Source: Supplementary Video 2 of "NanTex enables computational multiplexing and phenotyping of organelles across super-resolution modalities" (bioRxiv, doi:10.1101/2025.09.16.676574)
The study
The authors train a U-Net neural network to split a single-colour super-resolution image into separate predicted structure channels, using local texture instead of different dyes, and test it on several microscopy types and on living cells.

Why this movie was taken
It is the live-cell test with only one label. Living human U2OS cells express mRFP-KDEL, a red fluorescent marker of the ER; no second organelle is stained. Imaging is Airyscan (Zeiss LSM 980, 63x). The layout is 2x2: upper left, the original grayscale recording (labelled Ground Truth, contrast enhanced); upper right, the network's composite (green = ER, magenta = vesicles); lower left, the predicted ER channel; lower right, the predicted vesicle channel. The last three panels are computed from the first, so the colours are not separate dyes. The methods give about 260 ms between frames for Airyscan series; no clock is printed. A scale bar is drawn, but its length is not given in the text available.

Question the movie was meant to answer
How does the network divide a single-label ER recording between its two output channels, and how do the structures in each channel behave over time?

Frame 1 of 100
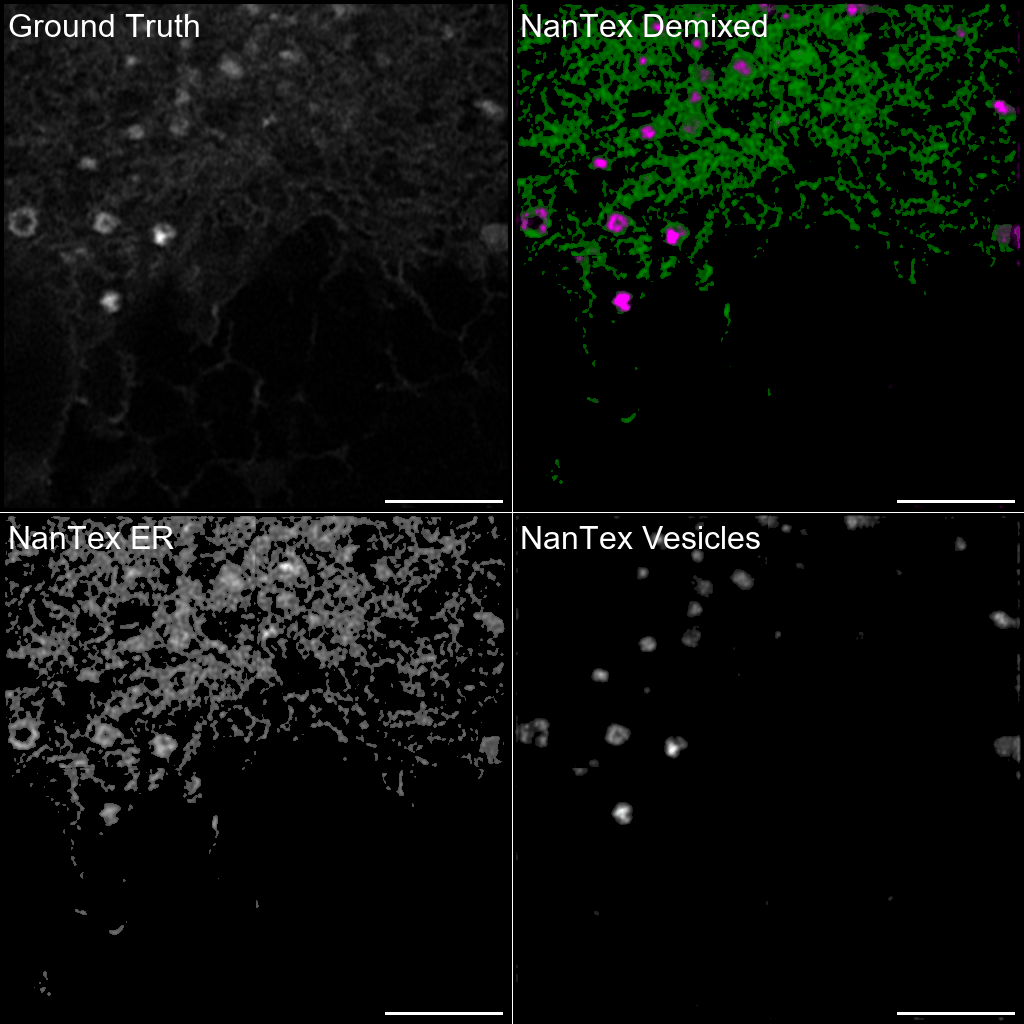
The endoplasmic reticulum (ER) of this U2OS cell is spread as one network, tightly packed on one side and thinning toward what is probably the cell periphery into tubules that meet at three-way junctions and enclose open polygons. In other cells the ER lumen is continuous; tubules are shaped by curvature proteins, drawn along microtubules and fused by atlastins [PMC5021524], while the KDEL tail returns escaped proteins from the Golgi. mRFP-KDEL should therefore fill the lumen and report ER shape.

The marker also concentrates in round bodies, some solid and some rings with a dim core, mostly within or bordering the dense ER. With no second label their identity is open: they may be lysosomes or autophagic bodies holding mRFP, which resists lysosomal acid and proteases [PMC9385206], or ER swellings or whorls; the rings could also be ER wrapped around another organelle.

The experiment asks whether texture alone separates these bodies from the network, and how each moves. At the start, the vesicle prediction captures most of the bright bodies, but about nine-tenths of the area it claims is also kept in the ER prediction, so the split is far from exclusive. The sparse tubules, continuous in the recording, are reduced to fragments in the ER prediction; that gap reflects their weak signal, not a broken ER.

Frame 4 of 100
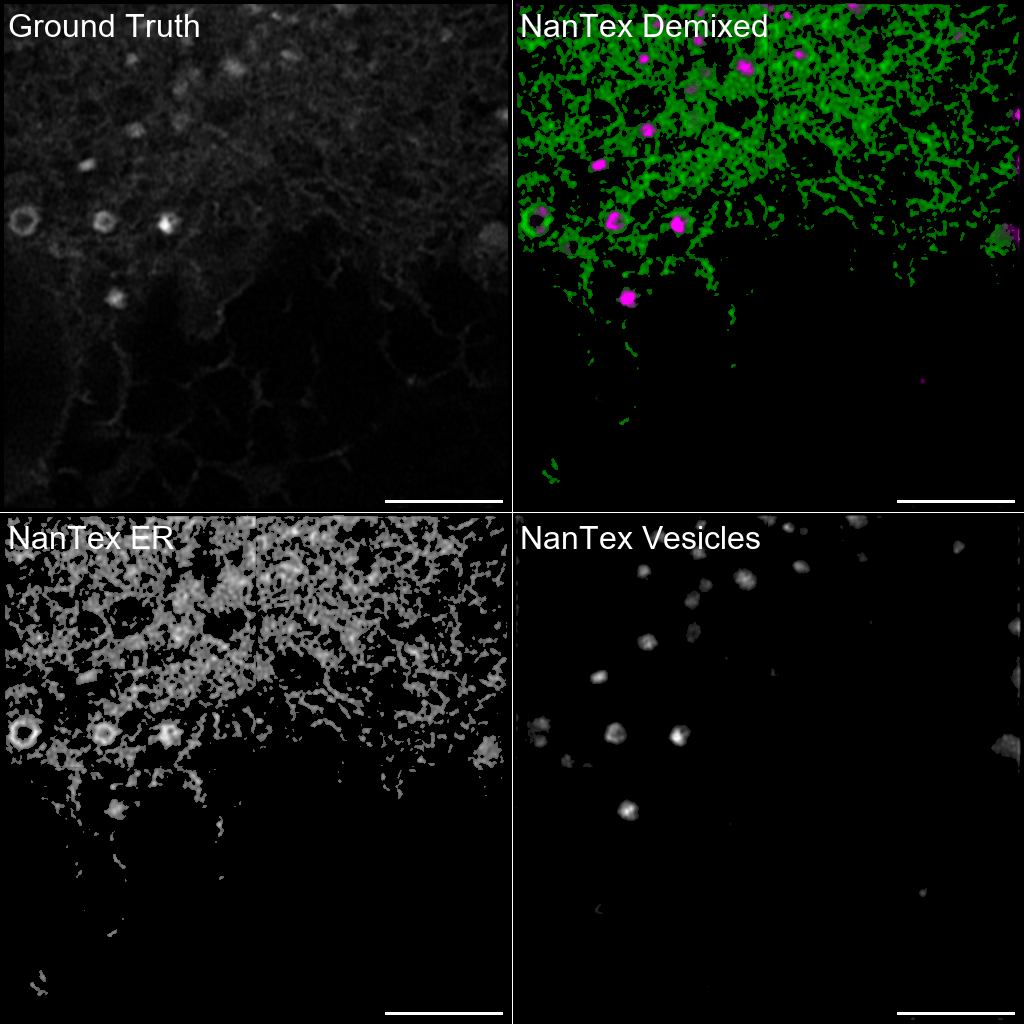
Individual round bodies are moving independently while the surrounding ER largely keeps its layout over about 0.8 s. A compact body at the field border opposite the large rings moves outward by about one width, mostly in the last interval, until the border cuts it off. The brightest body shifts steadily the other way, toward the dense ER, by about half its diameter, whereas the isolated body nearer the periphery only jostles and the two large rings stay nearly in place. Opposite directions argue against whole-cell drift. Short motor-driven steps along microtubules or tugging by attached ER could explain these movements; so brief a run cannot tell them from confined diffusion.

The peripheral tubules bend and shift slightly, but most polygons and junctions persist, as expected if the network is anchored yet flexible.

The two predictions change more than the cell does. The outermost ring looks much the same in the recording, yet is assigned increasingly to ER, while a body within the dense ER gains a vesicle assignment. The fuller ER prediction likewise does not show ER growth. These switches do not reveal a change in organelle identity.

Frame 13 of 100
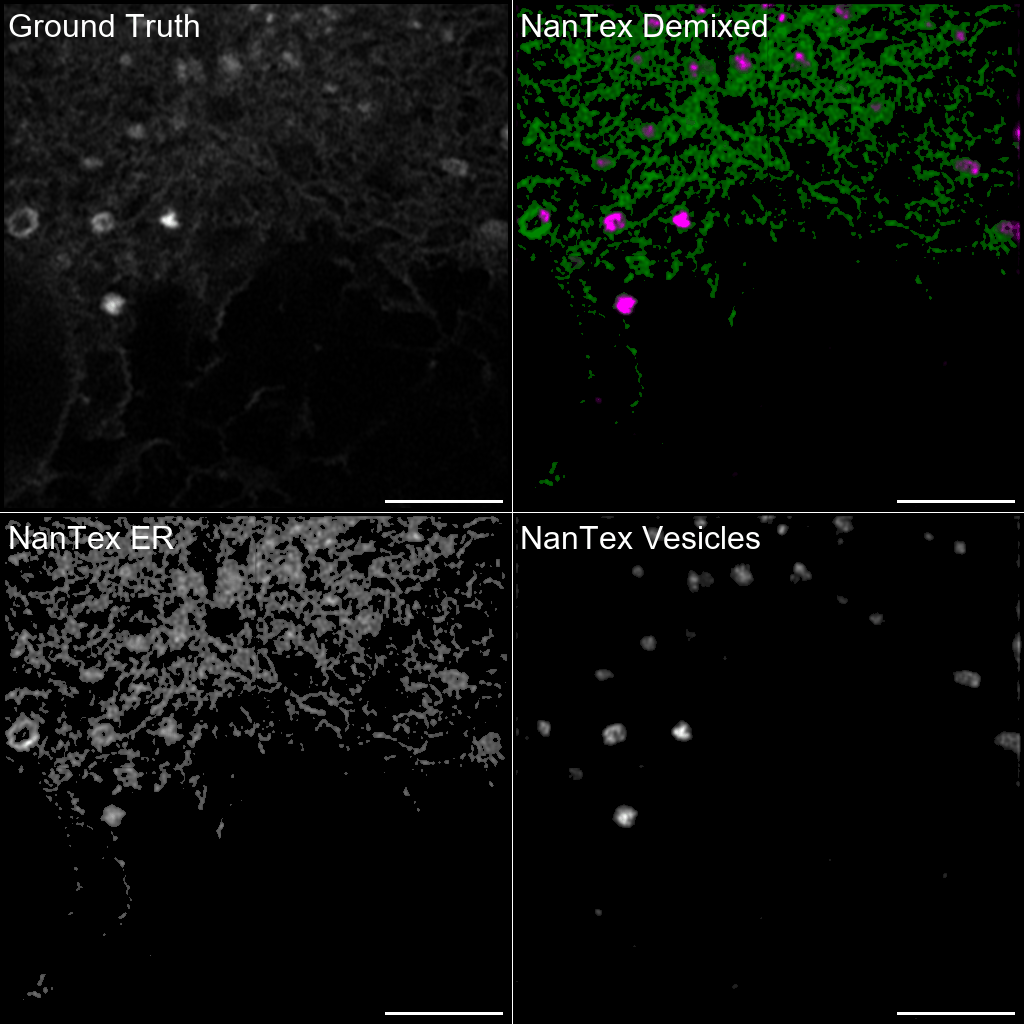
Over about 2.3 s, one elongated body makes a fast run that the others do not. It comes in at the field border opposite the large rings, dim at first, travels into the dense ER by roughly two of its lengths while brightening, then slips back slightly and stops. Such a directed run suits microtubule transport better than free diffusion, and could mark an endolysosome-like carrier, though ER pulling remains possible; the brightening suggests it also rose into focus.

The isolated body moves too: it shifts about half its width toward the dense ER and dims strongly within half a second, then returns outward and becomes brighter and larger. Dimming and recovery this quick point to a tilt or dip out of focus during a tug. The brightest body edges inward and shows a small dim core for over a second, so it is not simply solid. The two rings shift only slightly.

The sparse peripheral ER is also remodelling: several tubules and polygon edges present earlier are displaced or no longer visible, while the long tubules below the isolated body persist. Sliding, retraction and refusion could do this, as could tubules leaving focus.

The network first assigns the incoming body to ER alone and adds a vesicle assignment only once it is bright, so texture still does not assign each object to one class.

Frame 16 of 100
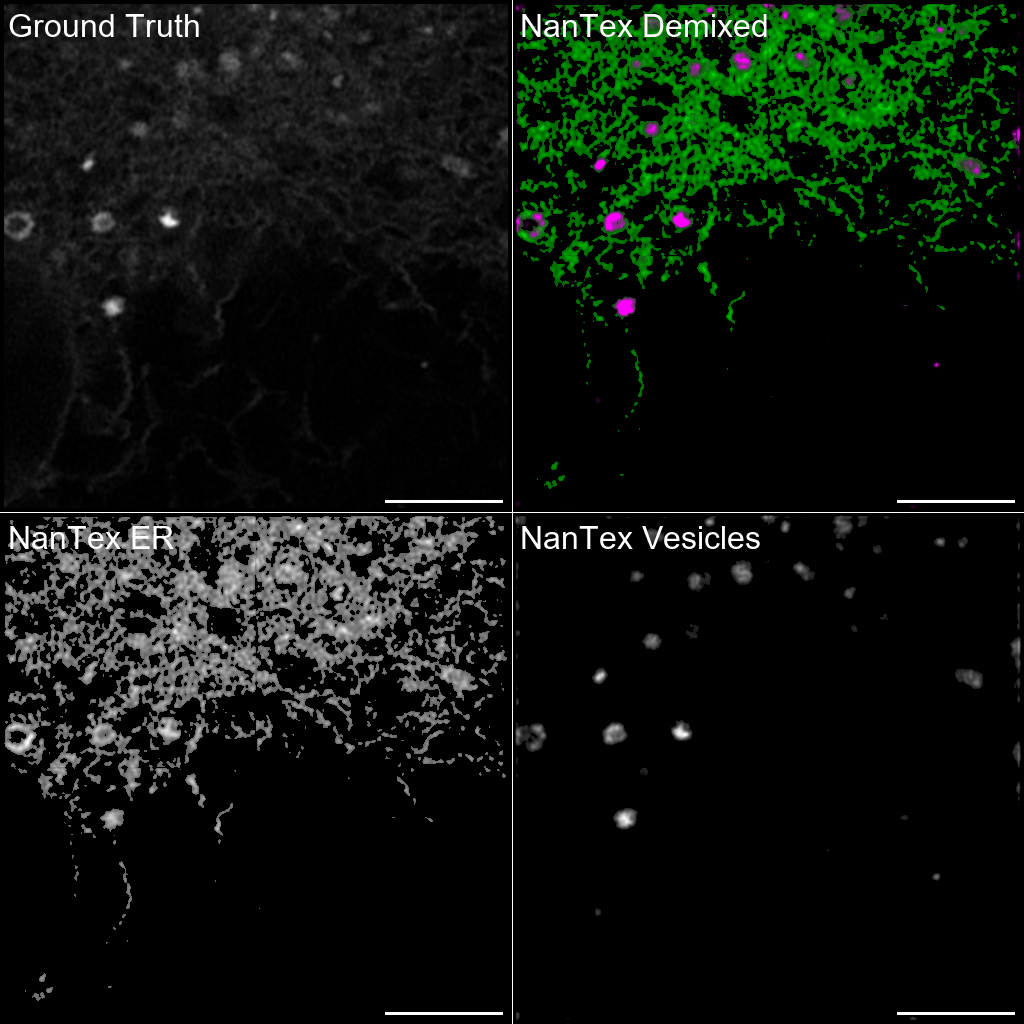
Over about 0.8 s the bodies keep behaving independently. The elongated body that had run into the dense ER has stopped: it stays in place, still bright and slightly granular, so its run was a single burst that ended in a pause, as a carrier that lets go of its track or becomes tethered would show. A separate compact body remains cut off at the field border.

A dim, elongated body deeper in the dense ER, above the rings, becomes compact and much brighter within two or three frames. That is too fast for new mRFP to be made and delivered, so it probably rose into focus, turned or condensed. The outer ring edges outward and looks rounder, while the inner ring, brightest body and isolated body barely move.

Peripheral tubules keep bending and rearranging, and branched tubules now show where fewer were visible. Some may have re-entered the focal plane rather than grown.

The ER prediction is again brighter and fuller without matching growth in the recording, and the outer ring still draws both assignments.

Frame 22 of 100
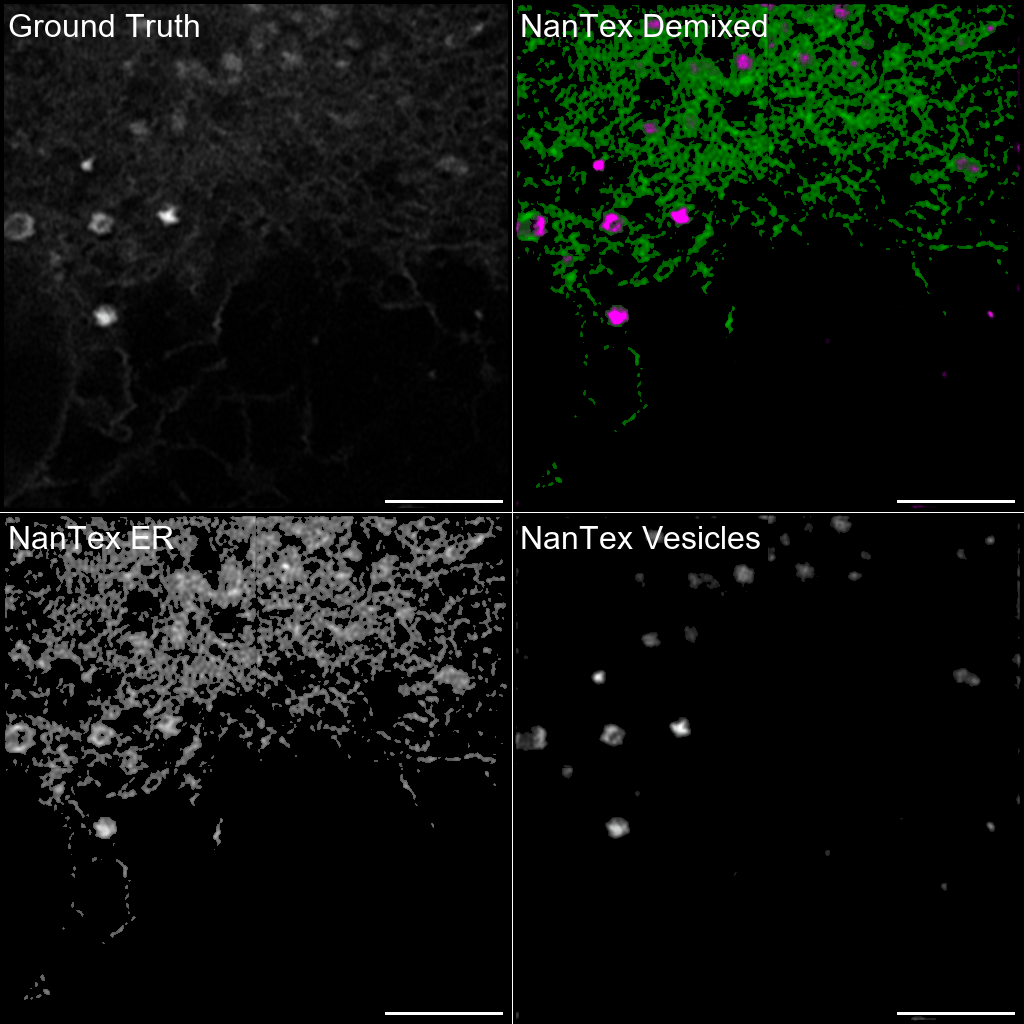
The isolated body moves again. It stays almost still for the first second, then shifts about half its width away from the dense ER, mostly in the last half second, extending the outward return it made earlier. The rings barely move, so this is a local movement rather than cell drift. The brightest body meanwhile edges about half its width into the dense ER and comes partly back. A brief motor pull or tension from attached ER could cause such moves, but steps this short could also be confined diffusion.

The inner ring's dim core becomes clearer while its size hardly changes, so it probably turned or shifted in focus rather than emptied.

The peripheral ER keeps remodelling: a tubule leading out of the dense ER looks straighter and longer, a cross-link below the isolated body more clearly closes a polygon, and an arc appears beside another branch. Tubule extension and fusion are plausible, though refocusing could reveal existing links.

The ER prediction misses most of these thin tubules. It still includes the moving body, which the vesicle prediction captures throughout.

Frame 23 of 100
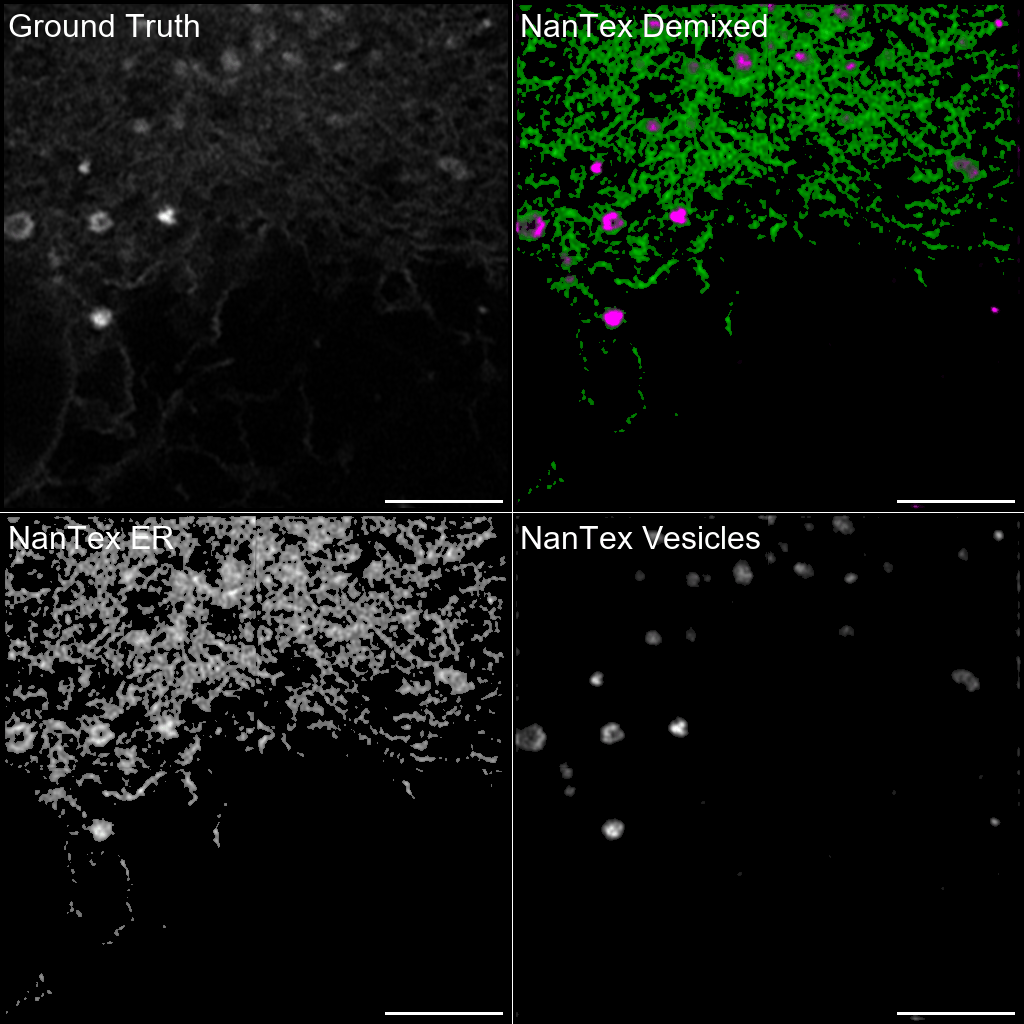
Peripheral ER tubules are rearranging within a single interval of about 0.26 s, while the large bodies mostly hold position. At the lower margin of the dense ER, near the isolated body, short pieces and a small loop give way to one longer curved tubule in both the recording and the ER prediction. A loop pulled open, tubule sliding or tubule fusion could produce this, but so could a tubule settling into focus. Farther along the margin, a rounded mesh becomes more angular, as if tension on its junctions had changed, while a faint cross-link in the sparse network becomes hard to see.

The isolated body moves about another fifth of its width, continuing its outward and sideways drift. That slightly favours a pull over random jostling, without excluding confined diffusion. Both rings stay nearly still, yet more of the outer ring is now assigned to vesicles, again a change in classification rather than identity. Of two tiny spots in the sparse network, the brighter one, riding on a tubule, stays in place, while the other dims, probably leaving focus.

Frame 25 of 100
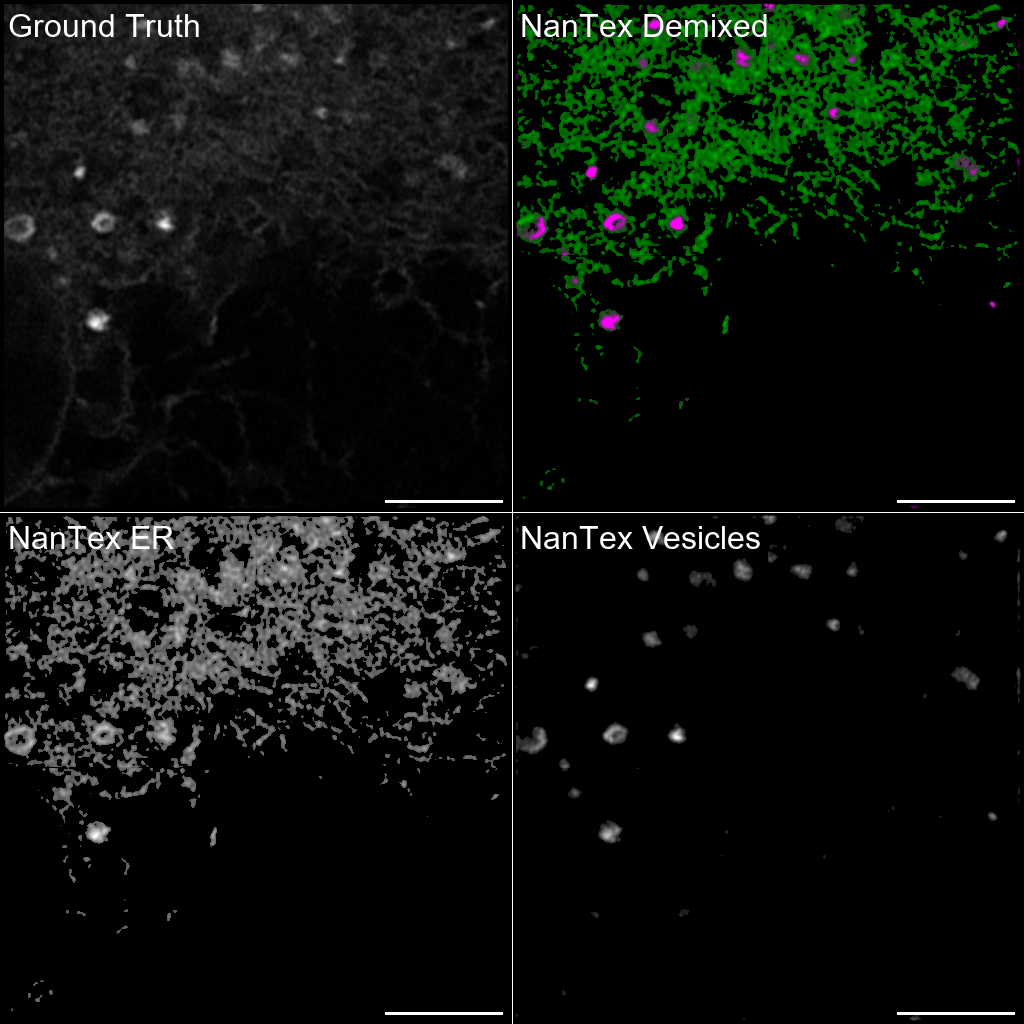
Several round bodies make short, separate moves over about 0.5 s, so local forces rather than cell drift are acting on them. The brightest body, recently almost still, shifts toward the periphery by a third to half its width, nearly all in the first interval, then pauses. A dim, elongated body within the dense ER appears to jump about one width, also mostly in that interval, and becomes compact and brighter. This stop-and-go motion fits brief motor pulls or ER tugging, though confined diffusion remains possible. The isolated body creeps onward, while the inner ring shifts slightly the opposite way. Its core, like the outer ring's, looks clearer, probably through tilt or focus.

The peripheral mesh that had become angular rounds up and shrinks, consistent with tension changing at its junctions. The long tubules below the isolated body dim but remain traceable, whereas the ER prediction loses much of them: weaker signal, not ER breakage. The outer ring is now a crescent in the vesicle prediction yet a full ring in the ER prediction.

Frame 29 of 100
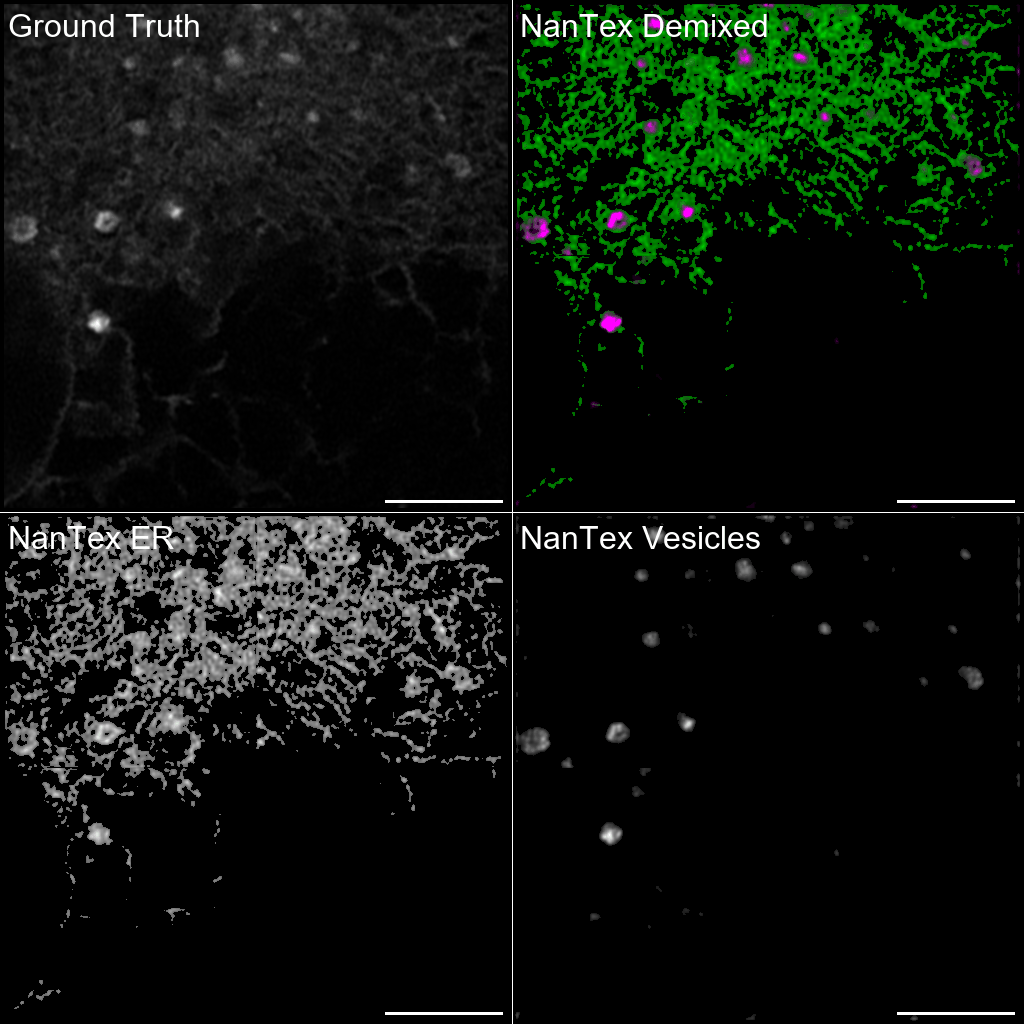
Several round bodies keep moving in separate stop-and-go steps over about 1 s, and one is lost from view. The brightest body reverses its earlier outward shift, creeping and then stepping into the dense ER, about one width in all and fastest in the last interval. A smaller body deeper in moves nearly its own width early, then pauses. The isolated body almost stops and the two large rings barely shift. Opposing motors or ER tugging would explain this better than drift, though confined diffusion remains possible.

A compact bright body above the inner ring dims over several frames and disappears without a clear sideways run, so it probably left focus; fusion or dispersal cannot be excluded.

In the sparse ER, the rounded mesh narrows into a wedge without a clear lower edge. Junction sliding or tubule detachment could do this, as could defocus. The ER prediction recovers fragments of the long tubules already present in the recording, while the outer ring's vesicle assignment broadens from crescent to disc.

